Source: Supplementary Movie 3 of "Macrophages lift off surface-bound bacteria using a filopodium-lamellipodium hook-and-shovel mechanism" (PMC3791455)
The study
The authors study the mechanics of how macrophages deal with bacteria stuck to a surface. They film mouse J774A.1 macrophages with E. coli carrying type 1 fimbriae, thin surface appendages tipped with the mannose-binding adhesin FimH. The glass is coated with fibronectin, to which macrophages adhere, and RNaseB, a mannose-bearing glycoprotein to which the bacteria adhere. Bacteria settle for 10 min before macrophages are added.

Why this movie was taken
It is one of the live recordings used to follow contacts between a macrophage and nearby bacteria over a long period. It is a single-panel, label-free DIC (transmitted light) movie at 37°C, so grey levels show relief, not a marker. The large central cell is the macrophage; the small rods are bacteria. No inhibitor or antibody is mentioned for this movie. Medium flows at 0.1 ml/min towards the top (arrow). The printed clock (mm:ss) runs from 00:00 to about 40:30; 401 frames, roughly 6 s apart by that clock. Some clock digits are blurred. Scale bar 10 µm.

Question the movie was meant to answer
How do the macrophage's edge and protrusions interact with surface-bound bacteria, how long do individual contacts last, and what happens to each bacterium's position?

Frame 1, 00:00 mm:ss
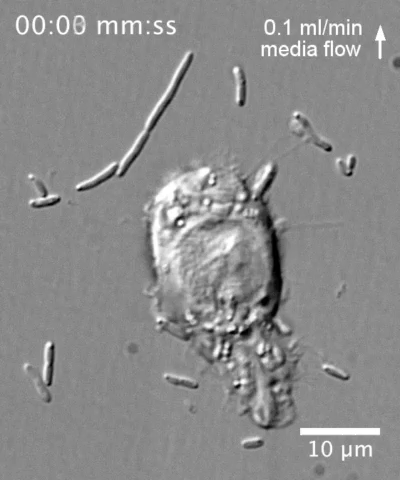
A macrophage meets prey that is glued down. FimH at the tips of the E. coli fimbriae holds mannose on the RNaseB-coated glass, and in other work this bond strengthens under tension [PMC4786642], so pulling alone may not free a bacterium. The macrophage grips the fibronectin, typically through integrins, and its actin can drive thin filopodia, broad lamellipodia and phagocytic cups. FimH can also bind mannosylated proteins on host cells, so cell and glass may compete for the same rod. The experiment asks which protrusions make contact, how long they hold, and whether bacteria are shifted, lifted or engulfed.

The macrophage is already attached and polarised. Its thick body, about 16 µm wide with steep flanks, probably houses the nucleus in the broad smooth central area, while vesicles crowd both ends. A thinner, vesicle-rich extension reaches about 12 µm upstream, fringed with fine processes; one frame cannot say whether it is advancing or retracting. Fine fibres also leave the flank, one running toward a bacterial cluster, and these could be filopodia or retraction fibres. One rod touches the downstream shoulder and two more lie against the base of the extension, one on each flank, but none is clearly internalised. The remaining rods, some in a chain, lie free of the cell body.

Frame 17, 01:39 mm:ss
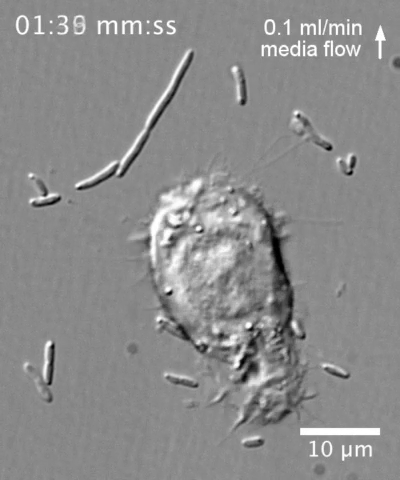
The macrophage draws in its first rod, the one that jutted from its downstream shoulder. Over about a minute the rod slides lengthwise into the cell outline, and by 01:39 it can no longer be made out. It moved against the flow, so cellular force must have pulled it, probably actin-driven uptake. DIC cannot exclude a rod carried over the top surface, so engulfment is likely rather than proven.

The cell body meanwhile shifts slightly upstream, its flank bulging into the base of the extension, which becomes shorter and broader and bristles with spikes. The rod at that base on the flank away from the chain is displaced outward by about 2 µm with the bulging edge, suggesting that its bonds to the glass slip or break under load, or that it is now held by the cell. The rod at the chain-facing base does not move.

From the extension, a filopodium reaches the inner pole of a rod a few micrometres away by about 01:14 without turning it. Fibres also still span from the receding shoulder to the distant cluster, now as two strands, favouring retraction fibres or lasting tethers. That cluster and the other distant rods stay put, so contact alone does not detach bacteria.

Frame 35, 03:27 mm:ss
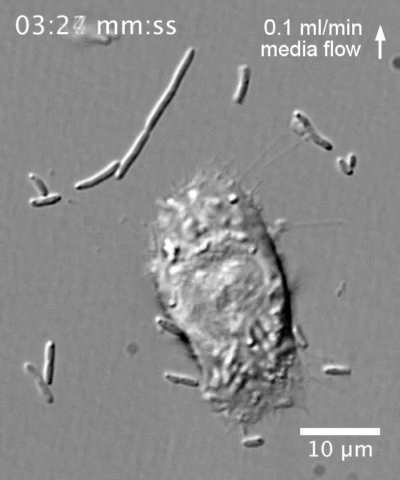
The macrophage turns its spiky upstream extension into a broad, thin lamella and moves its body into it. By 01:57 a smooth-edged sheet has spread there, probably driven by branched actin. By 03:27 the probable nucleus lies 2-3 µm farther upstream while both cell ends have barely moved, so the cell is redistributing its contents and flattening at its rear rather than crawling as a whole.

As the upstream region widens, its side reaches the inner pole of a nearby rod, which does not shift. The rod at the chain-facing base also holds position, and the one on the opposite flank moves upstream by only about 1 µm. No new uptake is clear, though rod-like bodies moving beside the nucleus could be ingested bacteria or elongated vesicles.

The upstream rod touched by the filopodium turns nearly level after about 02:15 while a faint strand still reaches its inner pole, so a weak pull is possible. A rod downstream, however, reverses its tilt without visible contact, so bacteria can also pivot on a partial attachment, and turning alone does not show pulling. The strands to the distant cluster persist but bow, suggesting little tension.

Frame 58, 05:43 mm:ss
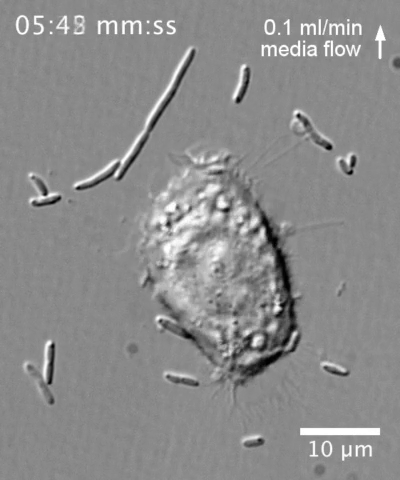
The macrophage reverses the upstream push of the last interval. Its broad lamella starts to withdraw after about 04:15, and by 05:43 that end has shortened by roughly 5 µm into a thick, dark-edged margin, leaving a fan of fine retraction fibres where membrane is still stuck to the glass. Actomyosin contraction with loss of adhesions probably drives this. The downstream margin meanwhile throws up curved ruffles and gains about 2 µm, so the upstream lamella was a transient excursion rather than a committed front.

The retreat sorts the bacterial contacts. The rod touched by the lamella's side is released without being displaced, so that contact lasted only a few minutes. The rod on the opposite flank stays at the cell's edge and pivots until its tilt reverses, while a taut ridge runs from it into the cell. It seems to pin that corner, though DIC cannot tell a bound rod from a fold passing beside it. The rod at the base of the former extension remains in place, still touching the cell. No new uptake is clear.

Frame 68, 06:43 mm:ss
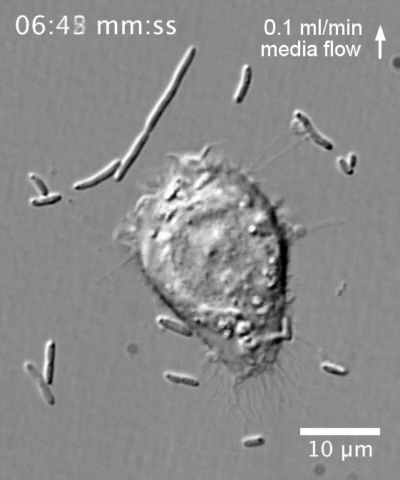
The macrophage is swinging its protrusive activity away from the upstream end and toward the downstream side, on the flank facing the bacterial chain. A thin, ruffled lobe grows there from about 05:57 and reaches roughly 3 µm beyond the old edge, probably by branched actin assembly, while the downstream margin keeps ruffling without reaching the chain. Upstream, the dark-edged margin thins into a flat apron and the thick cytoplasm withdraws behind it, leaving a wider fan of retraction fibres. That end is probably still contracting, but held by residual adhesions.

The two touching rods respond differently. The rod at the base of the former extension stays put as the cell edge slides off it, leaving only its inner pole in contact, which makes firm capture by the cell less likely. The rod on the opposite flank pivots further, almost upright, and shifts about 1 µm with the receding edge. The ridge still meets it at its upstream pole, consistent with a pull on that pole, though DIC cannot show the bond. No uptake is evident.

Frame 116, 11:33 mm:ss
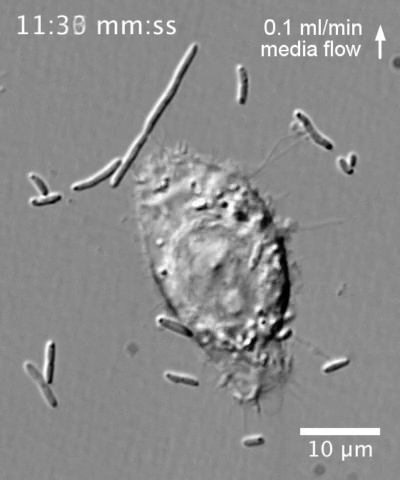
The macrophage keeps probing both ends without choosing a front. The lobe on its chain-facing flank collapses by about 08:20. Thin spikes and ruffles follow at the downstream end, and by 11:33 a flat lamella has spread from that corner to the chain's edge. The chain swings only slightly, so contact is close but no strong pull is evident. Upstream, the apron re-extends by about 3 µm, throwing up a rounded ruffle near 10:45, so actin assembly has restarted where contraction dominated.

Around 08:00 a thin, spiky sheet covers part of the rod at the former extension's chain-facing base, then withdraws within a minute without moving it, suggesting that the glass bond outlasts a brief, weak grip. The opposite-flank rod pivots repeatedly and now lies obliquely against the cell; the ridge has gone, so any pull through it was probably released without uptake. A distant upstream rod also flips its tilt, while a fine strand still runs to its inner pole, so tethering and flow are both possible.

A rod-like body beside the nucleus, distinct since about 09:09, may be an ingested bacterium.

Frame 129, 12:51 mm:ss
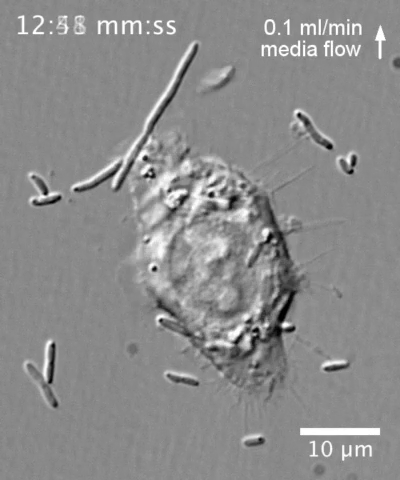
The macrophage spreads along the bacterial chain while its flanks flatten. Angular folds and spikes rise on both sides by 12:15, then collapse into a thin fringe on the chain-facing flank and straight fibres opposite, suggesting actin-driven probing that leaves adherent membrane behind. The downstream lamella reaches the chain, and faint membrane appears on its far side by 12:39, so the cell probably passes over or under it. The chain hardly moves, suggesting its glass bonds withstand this contact.

A thin edge now veils the inner part of the opposite-flank rod without shifting its outer pole, an early covering rather than proven uptake. Strands toward the distant cluster straighten, indicating more tension, but the cluster stays put.

A free downstream rod swings and blurs after 12:27, probably lifting off the glass on a residual tether. No cell contact is visible, so not every displacement reflects macrophage pulling. The body beside the nucleus keeps its straight rod shape, strengthening the case for an ingested bacterium.

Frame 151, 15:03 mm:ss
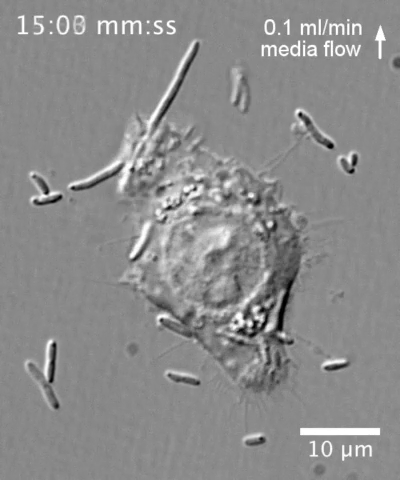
The macrophage acquires a bacterium on its chain-facing flank. A curved ruffle rises there by 13:30, and from 13:45 a rod that was not visible before projects from the same spot, swinging. By 15:03 it has turned almost parallel to the edge and lies against the margin beside the nucleus. No loose rod is seen approaching, so it may have emerged from above or beneath the cell, although flow could deliver one between frames. This is holding and reorientation, not yet proven engulfment.

The downstream lamella now ruffles and spikes over the chain's inner part, breaking up its outline, yet the chain moves less than about 1 µm, so covering still does not detach it. The rod at the chain-facing upstream flank stays put, while the one opposite shifts upstream by about 1.5 µm at the cell edge, consistent with a local pull. Just inside that edge a straight, rod-thick body becomes distinct by 13:27 and meets the rod's inner pole, perhaps a second bacterium within or beneath the cell.

The cell flattens and widens, sharpening the nuclear outline. The rod-like body beside the nucleus fades after 13:15, leaving its identity as an ingested bacterium uncertain. The free downstream rod still swings but does not wash away, supporting a residual tether.

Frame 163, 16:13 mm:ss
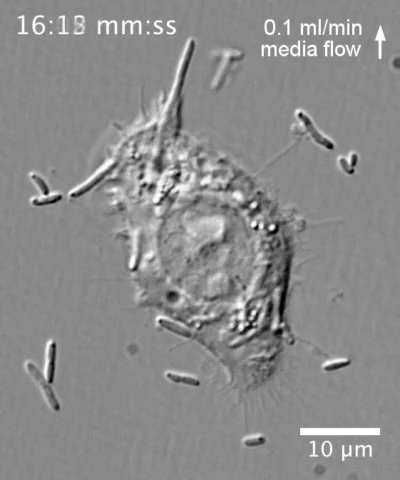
The macrophage now moves the chain it had only covered, and membrane climbs along its long rod. From about 15:39 the rod swings steeper: its covered part shifts by 1-2 µm toward the cell midline while its outer tip moves by less than 1 µm. By 16:13 a tapered, spiky sleeve wraps its base, leaving a shorter length exposed. The neighbouring rod turns the same way by 10-15°, its outer pole slipping about 1 µm upstream, and the joint between them opens. This suggests actin-driven wrapping combined with a sideways pull that exceeds some glass bonds, weakening the earlier idea that the chain withstands contact. It is not yet complete uptake.

The flank-captured rod turns further parallel to the edge and slides about 1 µm upstream, against the flow, so the cell probably holds it. Nearby, after folds ruffle the margin, a round dark body appears beside the nucleus, perhaps a macropinosome. Upstream, the apron's flank pulls inward, while the rod at its base stays fixed.

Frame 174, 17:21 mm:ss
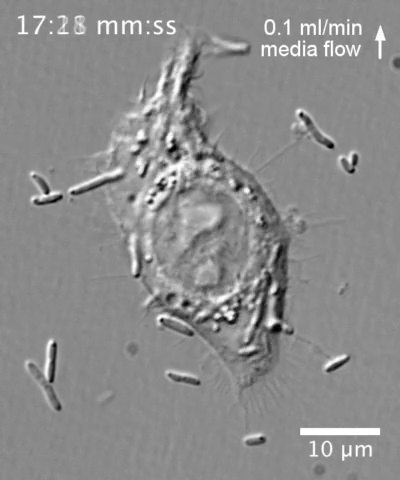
The macrophage runs its membrane along the chain's long rod to the tip. Over about a minute the sleeve advances roughly 8 µm while the outer tip shifts by less than 1 µm, so the rod is being covered where it lies rather than reeled in. Actin polymerisation probably drives this, perhaps with FimH-mannose bonds helping membrane zip along the rod. Thick, granular cytoplasm follows into the spiky extension, but DIC cannot show whether a phagosome has closed. At its end the sleeve meets the free, swinging rod, which may now be caught.

The neighbouring chain rod pivots about its anchored outer pole as its inner pole moves 1-2 µm upstream, and a thin lamella spreads between it and the flank-captured rod. That rod stays at the margin.

A straight band briefly links the sleeve's base to the nuclear flank, perhaps a hidden rod or a tension-bearing fold. Upstream, the apron narrows further, drawing the cell into a spindle; elongated bodies there could be ingested bacteria or vesicles.

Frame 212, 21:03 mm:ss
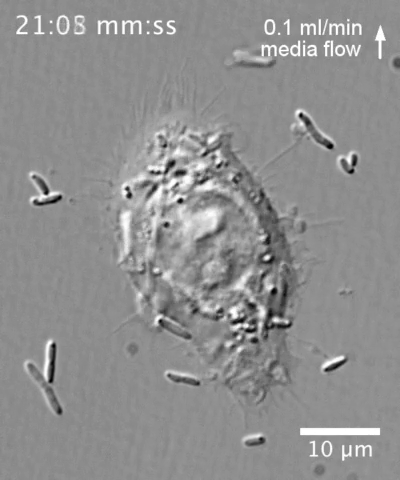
The macrophage collects the chain it had covered. From about 17:50 its downstream extension retracts by roughly 10 µm, fastest near 19:20-19:50 at about 6 µm/min, leaving retraction fibres but no rod on the glass, so the long rod most likely came in with it, probably pulled by actomyosin. The neighbouring rod repeats the sequence faster: membrane runs along it to the outer pole by about 19:13, and within another minute or so that site is empty while rod-like bodies lie inside the cell edge. This is strong evidence that wrapping followed by contraction detaches fimbriated bacteria, though DIC cannot show sealed phagosomes.

A rounded lobe rises beside the flank-captured rod near 19:50. The rod then shifts about 3 µm downstream and lies within the spread margin, so it is probably being enclosed.

The swinging rod stays free and clear of the cell, so the earlier suspicion that it was caught looks wrong. Upstream, ruffling resumes as the spindle rounds up, while the rod near the apron's base still does not move.

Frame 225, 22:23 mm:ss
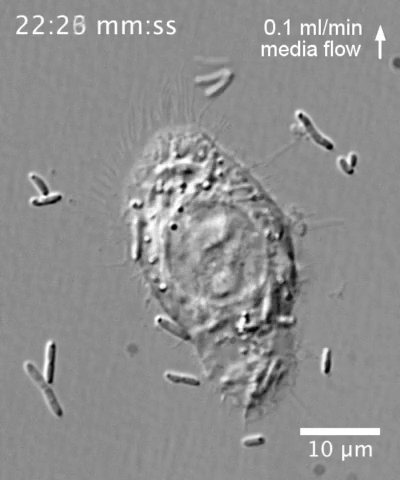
The macrophage contracts its downstream end and chain-facing flank while pushing activity upstream. The spiky downstream corner smooths into a dome, the chain-facing margin draws in by 1-2 µm, leaving fine fibres, and the nucleus shifts upstream by about 1 µm. The upstream end fans out, ruffles and gains 1-2 µm, probably through actin assembly.

The flank-captured rod moves inward with that margin, so the cell probably holds it firmly; it now lies sharply outlined at the edge, and enclosure remains unproven. Elongated bodies near the downstream side of the nucleus could be ingested chain bacteria or vesicles.

The upstream lamella spreads close to a nearby rod without displacing it, and the rod at the apron's base also stays put. The distant upstream rod abruptly swings parallel to the flow after about 22:11, pivoting near its inner pole. The fine strand that had reached that pole since early in the recording is still clear at 22:04 but no longer distinct at 22:23, so loss of a tether could have let flow turn the partly attached rod, though the advancing lamella may have disturbed it.

The loose rod downstream keeps swinging and comes nearer the retraction fibres, perhaps on a tether; frame blending makes its limbs unreliable to count.

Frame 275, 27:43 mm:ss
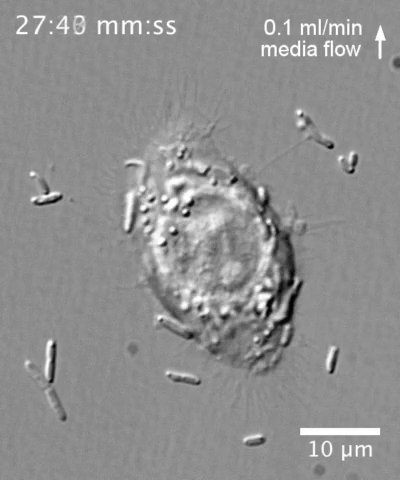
The macrophage probes upstream, then contracts from both ends and becomes more compact. Its upstream lamella ruffles and broadens until about 26:30, then withdraws by about 5 µm, leaving a fan of retraction fibres; thick cytoplasm also recedes by about 2 µm downstream. Actomyosin probably outpaces actin assembly here.

The rod beside the upstream end repeatedly swings toward the lamella and back, yet ends within about 1 µm of its starting place, so neither contact nor flow frees it. The rod at the apron's base stays fixed. The short opposite-flank rod keeps pivoting. Beside it a longer rod, about 5 µm, becomes sharply outlined along the steep margin from about 24:30 and lies lengthwise there at 27:43, probably the body that had lain just inside this edge, so it was uncovered rather than taken deeper.

The flank-captured rod swings its outer pole off the cell near 26:20-26:30, is blurred by ruffles for about half a minute, and by 27:43 stands just outside the thick margin, so earlier enclosure was incomplete. Rod-like bodies gather on the nucleus's upstream side from 23:11, consistent with ingested chain bacteria; their loss by 27:43 could reflect a focus shift rather than digestion.

The loose downstream rod briefly settles near its old place, then leaves by about 26:55, probably freed into the flow.

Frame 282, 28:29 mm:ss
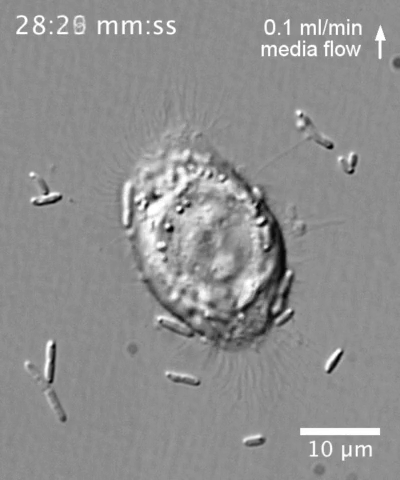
The macrophage retracts its upstream end further, with a burst of withdrawal. Most of the roughly 3 µm retreat falls between about 27:53 and 28:07, and the exposed fan of fibres shows that membrane stays stuck to the glass. Sudden loss of adhesions under actomyosin tension would fit this speed. The nucleus shifts about 1 µm downstream and toward the former chain side, while the thin downstream apron holds.

As the opposite flank draws in, the long rod along it moves about 1 µm with the edge. The short rod, in contact with this flank since the start, shifts about 2 µm and pivots outward, so the cell probably drags both, although the downstream part of the motion could be helped by flow. The rod at the apron's base again does not move.

Thick cytoplasm broadens back against the presumed flank-captured rod, which slides about 1 µm downstream but remains outside. A rod-like body emerges beside the nucleus on the opposite flank, perhaps an ingested bacterium or a vesicle coming into focus. The free upstream-side rod tilts without visible contact.

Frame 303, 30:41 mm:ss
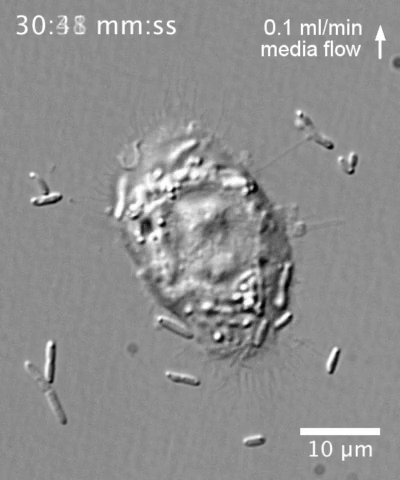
The macrophage switches from contraction back to spreading, ruffling around most of its perimeter as it flattens. Curved folds rise on the chain-facing flank and both downstream shoulders between about 28:50 and 30:15. Most collapse by 30:41, but a broader downstream lamella remains and the upstream apron regains about 1 µm. Renewed actin assembly probably drives this. The steep opposite flank thins into a flat margin, sharpening the boundary of the thick cytoplasm. A round, dark body beside the nucleus could be a macropinosome formed by ruffling.

The presumed flank-captured rod shifts outward and downstream by about 1 µm with the spreading edge and now lies against thin membrane, so contact is renewed without clear enclosure. Membrane spreads beside the two opposite-flank rods, which barely move, and the rod at the apron's base stays fixed.

A rod-like body appears inside the upstream margin, perhaps a bacterium, though a straight fold lay nearby earlier. The one beside the nucleus fades, leaving its identity unresolved. The free upstream-side rod pivots steeper without visible contact.

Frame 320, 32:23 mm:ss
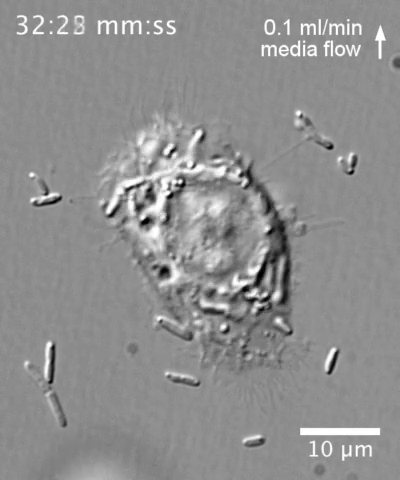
The macrophage spreads thin membrane at both ends while thick cytoplasm gathers around the nucleus. Upstream, the apron widens toward the opposite flank and advances about 1 µm as vesicles withdraw from it. Downstream, ruffles and spikes spread past the presumed flank-captured rod, which shifts outward by about 1 µm and tilts; by 32:23 a long ridge, probably a contractile fold, runs from it along the nucleus. The rod is more surrounded, but closure is unproven.

On the opposite flank, the cell edge thickens after about 32:00, and the long rod now lies inside its steep margin, probably covered. Its shorter neighbour pivots repeatedly, ending with its tilt reversed as the apron reaches it, so its bond permits rotation.

A straight body in the downstream lamella moves outward by 1-2 µm and steepens without changing shape, favouring a bacterium over a fold. The one in the upstream apron also turns, then is lost from view. A second round dark body appears on the chain-facing side by about 31:14 and persists, perhaps another macropinosome. The rod at the apron's base stays fixed.

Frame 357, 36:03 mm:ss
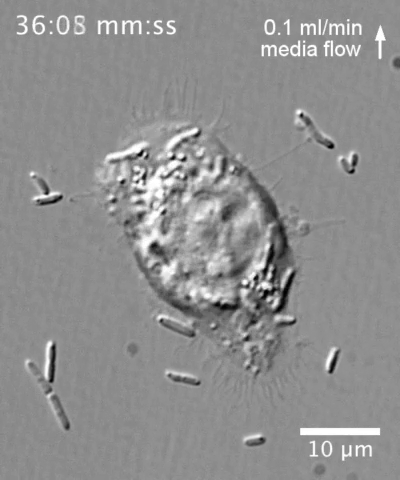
The macrophage stops ruffling and smooths into a flatter, spindle-like shape. A spiky protrusion from the chain-facing downstream corner nearly reaches the pair of rods beyond it around 33:35, stopping about 1 µm short, then withdraws by 35:30 without moving them; a fine fibre already lay along this path. The long ridge breaks up as it does, so it was a transient fold.

The presumed flank-captured rod is hidden by this ruffling. A similar rod then emerges inside the thin downstream lobe, about 6 µm farther downstream. If it is the same one, the cell carried it along. The straight body nearby swings flatter while keeping its shape, further supporting a bacterium.

The opposite-flank rod stands out obliquely at the edge, so my earlier reading that it was covered now looks doubtful; its neighbour pivots crosswise. Upstream, the apron tapers, probably by contraction, while the rod at its base stays fixed. The large dark bodies shrink or fade as smaller ones appear along that flank, consistent with macropinosomes maturing, though focus could contribute.

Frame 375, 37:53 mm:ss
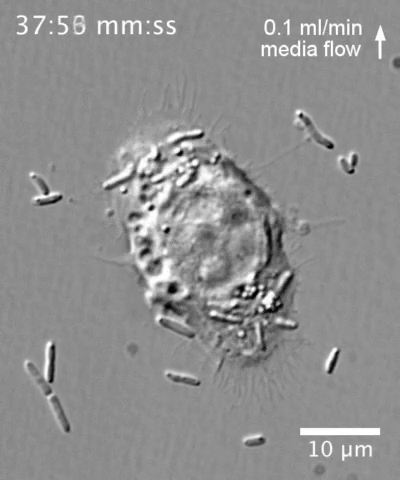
The macrophage fills its chain-facing flank with round, dark bodies while drawing in its margins. These reach up to about 2 µm across by 37:38 and line the thin flank beside the nucleus, probably macropinosomes growing by fusion or newly formed, so my reading that this set was simply shrinking looks incomplete. A ruffle then rises at that flank's upstream end, against the rod at the apron's base, which still does not move.

Downstream, spikes and folds surge around the presumed flank-captured rod between 36:44 and 36:59, then subside. The rod turns and travels about 3 µm upstream, against the flow, so the cell holds it, yet its outer pole now juts beyond the margin and enclosure is incomplete. The straight body nearby only tilts flatter.

The upstream apron shortens and blunts by about 1 µm. Two rod-like bodies become distinct within it, perhaps ingested bacteria moving into focus. The opposite-flank rod swings more obliquely, and cytoplasm or membrane obscures its inner part, suggesting partial covering.

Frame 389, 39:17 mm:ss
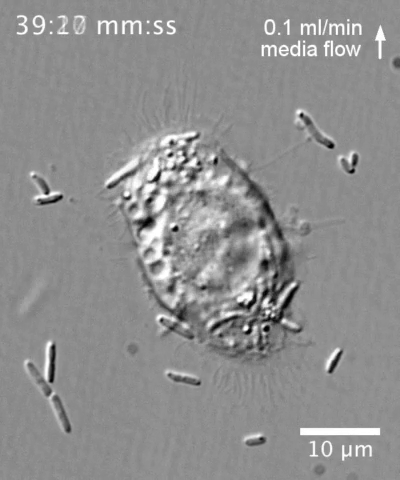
The macrophage pulls its flanks taut and becomes a smoother, more compact oval, probably as cortical actomyosin tension outweighs protrusion. The folds on the opposite flank flatten by about 38:38 into a steep margin. The ruffle beside the rod at the apron's base also subsides, while that rod stays fixed. Upstream, the apron withdraws by about 1 µm from its retraction fibres.

As the downstream corner draws in, more of the presumed flank-captured rod is exposed and it tilts closer to the margin. Its outer pole hardly moves, so the cell is uncovering it rather than swallowing it. The two opposite-flank rods also remain outside: the long one juts out further, weakening the partial covering I suggested, and its neighbour tilts upstream.

In the apron, one of the two rod-like bodies becomes a curved line, favouring a fold over an ingested bacterium. The probable macropinosomes show clearer rims while the one nearest the apron is lost from view, consistent with maturation or a focus change.

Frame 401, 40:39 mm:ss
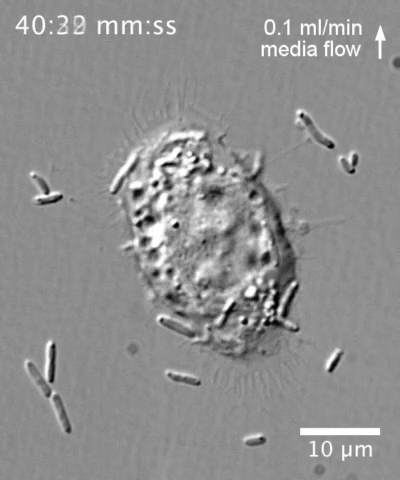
The macrophage relaxes from its taut oval and resumes probing. The opposite flank spreads outward by about 1 µm as a smooth, thin margin, and the chain-facing edge loses its sharp outline and puts out a short spike. After about 40:17 a forked fold rises on the downstream shoulder toward the distant cluster, probably driven by actin. The strand to that cluster still spans the gap, as it did at the start, so such a contact can last 40 minutes without moving its bacteria.

Both held rods pivot to lie more nearly along the cell edge: the presumed flank-captured rod and the long opposite-flank rod. They move with the margin but are still not enclosed. The rod at the apron's base remains fixed even as a small spike forms beside it.

Inside the apron, a straight, rod-sized body about 4 µm long becomes distinct by 40:05 and turns steeper without changing shape. An ingested bacterium is therefore again plausible, and my preference for a fold was too strong.

The large rimmed bodies give way to smaller dark ones, consistent with macropinosomes shrinking, though focus may contribute. Over 40 minutes, then, contact alone rarely detached bacteria; the chain disappeared only after wrapping and retraction.

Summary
The macrophage detaches glued-down prey through two coupled activities: thin membrane extends over a bacterium, probably by actin assembly, and the cell then contracts and brings the rod in. FimH-mannose bonds probably hold the rods to the glass. The cell stays largely in place, alternating spreading and retraction at both ends.

One rod on its shoulder slides into the cell outline by 01:39. The upstream lamella spreads by 03:27 and withdraws by 05:43. Downstream membrane reaches the bacterial chain by 11:33-12:51 and tilts its long rod from 15:39. It covers that rod to its tip by 17:21 and, from about 17:50, retracts about 10 µm; at 21:03 the chain is gone from the glass. Another rod, of unknown origin, appears at the chain-facing margin by 13:45 and is dragged along it but ends exposed. After 22:23 the cell becomes more compact and ruffles without another clear capture. At 40:39 several rods still border it and retraction fibres fringe both ends.

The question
The movie answers this partly. Contacts last from about two minutes (the rod released by the withdrawing lamella) to the whole recording. A thin strand spans to the downstream cluster from 00:00 to 40:39, and the cluster never leaves its place. Another strand reaches an upstream rod's inner pole from about 01:14 until about 22:04; this rod pivots but stays within about 1 µm. The rod at the apron's chain-facing base is fixed throughout, although membrane repeatedly touches it. A short rod on the opposite flank is pivoted and dragged 1-2 µm at a time for 40 minutes without uptake. Only the shoulder rod (by 01:39) and the chain (15:39-21:03) clearly leave the glass during cell contact, the chain after wrapping and retraction. Force, FimH dependence and phagosome closure remain unresolved, because DIC shows neither bonds nor sealed membranes.

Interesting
Some attached bacteria grow and divide. One rod far upstream of the chain-facing flank lengthens from about 5 to 10 µm, bends at mid-length by 30:41 and is two cells at 40:39; its neighbour barely lengthens. I am confident of the growth. The chain's long rod also lengthened by roughly 15% before capture, so some movement I linked to pulling may have been growth. In another movie of the study, most untouched rods barely lengthen in 55 minutes, so growth varies. Testing: growth-arrested bacteria, or a division marker.

Untouched rods pivot, and one swings from about 12:35 and leaves by about 26:55. Untouched rods also turn in that other movie, so rotation alone is not evidence of macrophage pulling. Attachment at one pole, with growth or flow loosening bonds, is a guess. Testing: labelled fimbriae, varied flow and added mannose, with no macrophages.

Dark, round bodies fill the chain-facing flank near 37:38, then shrink. They are probably macropinosomes, with moderate confidence, since focus also changes. They could signal heavy fluid uptake after ruffling. Testing: fluorescent dextran with a plasma-membrane marker, with and without a macropinocytosis inhibitor.

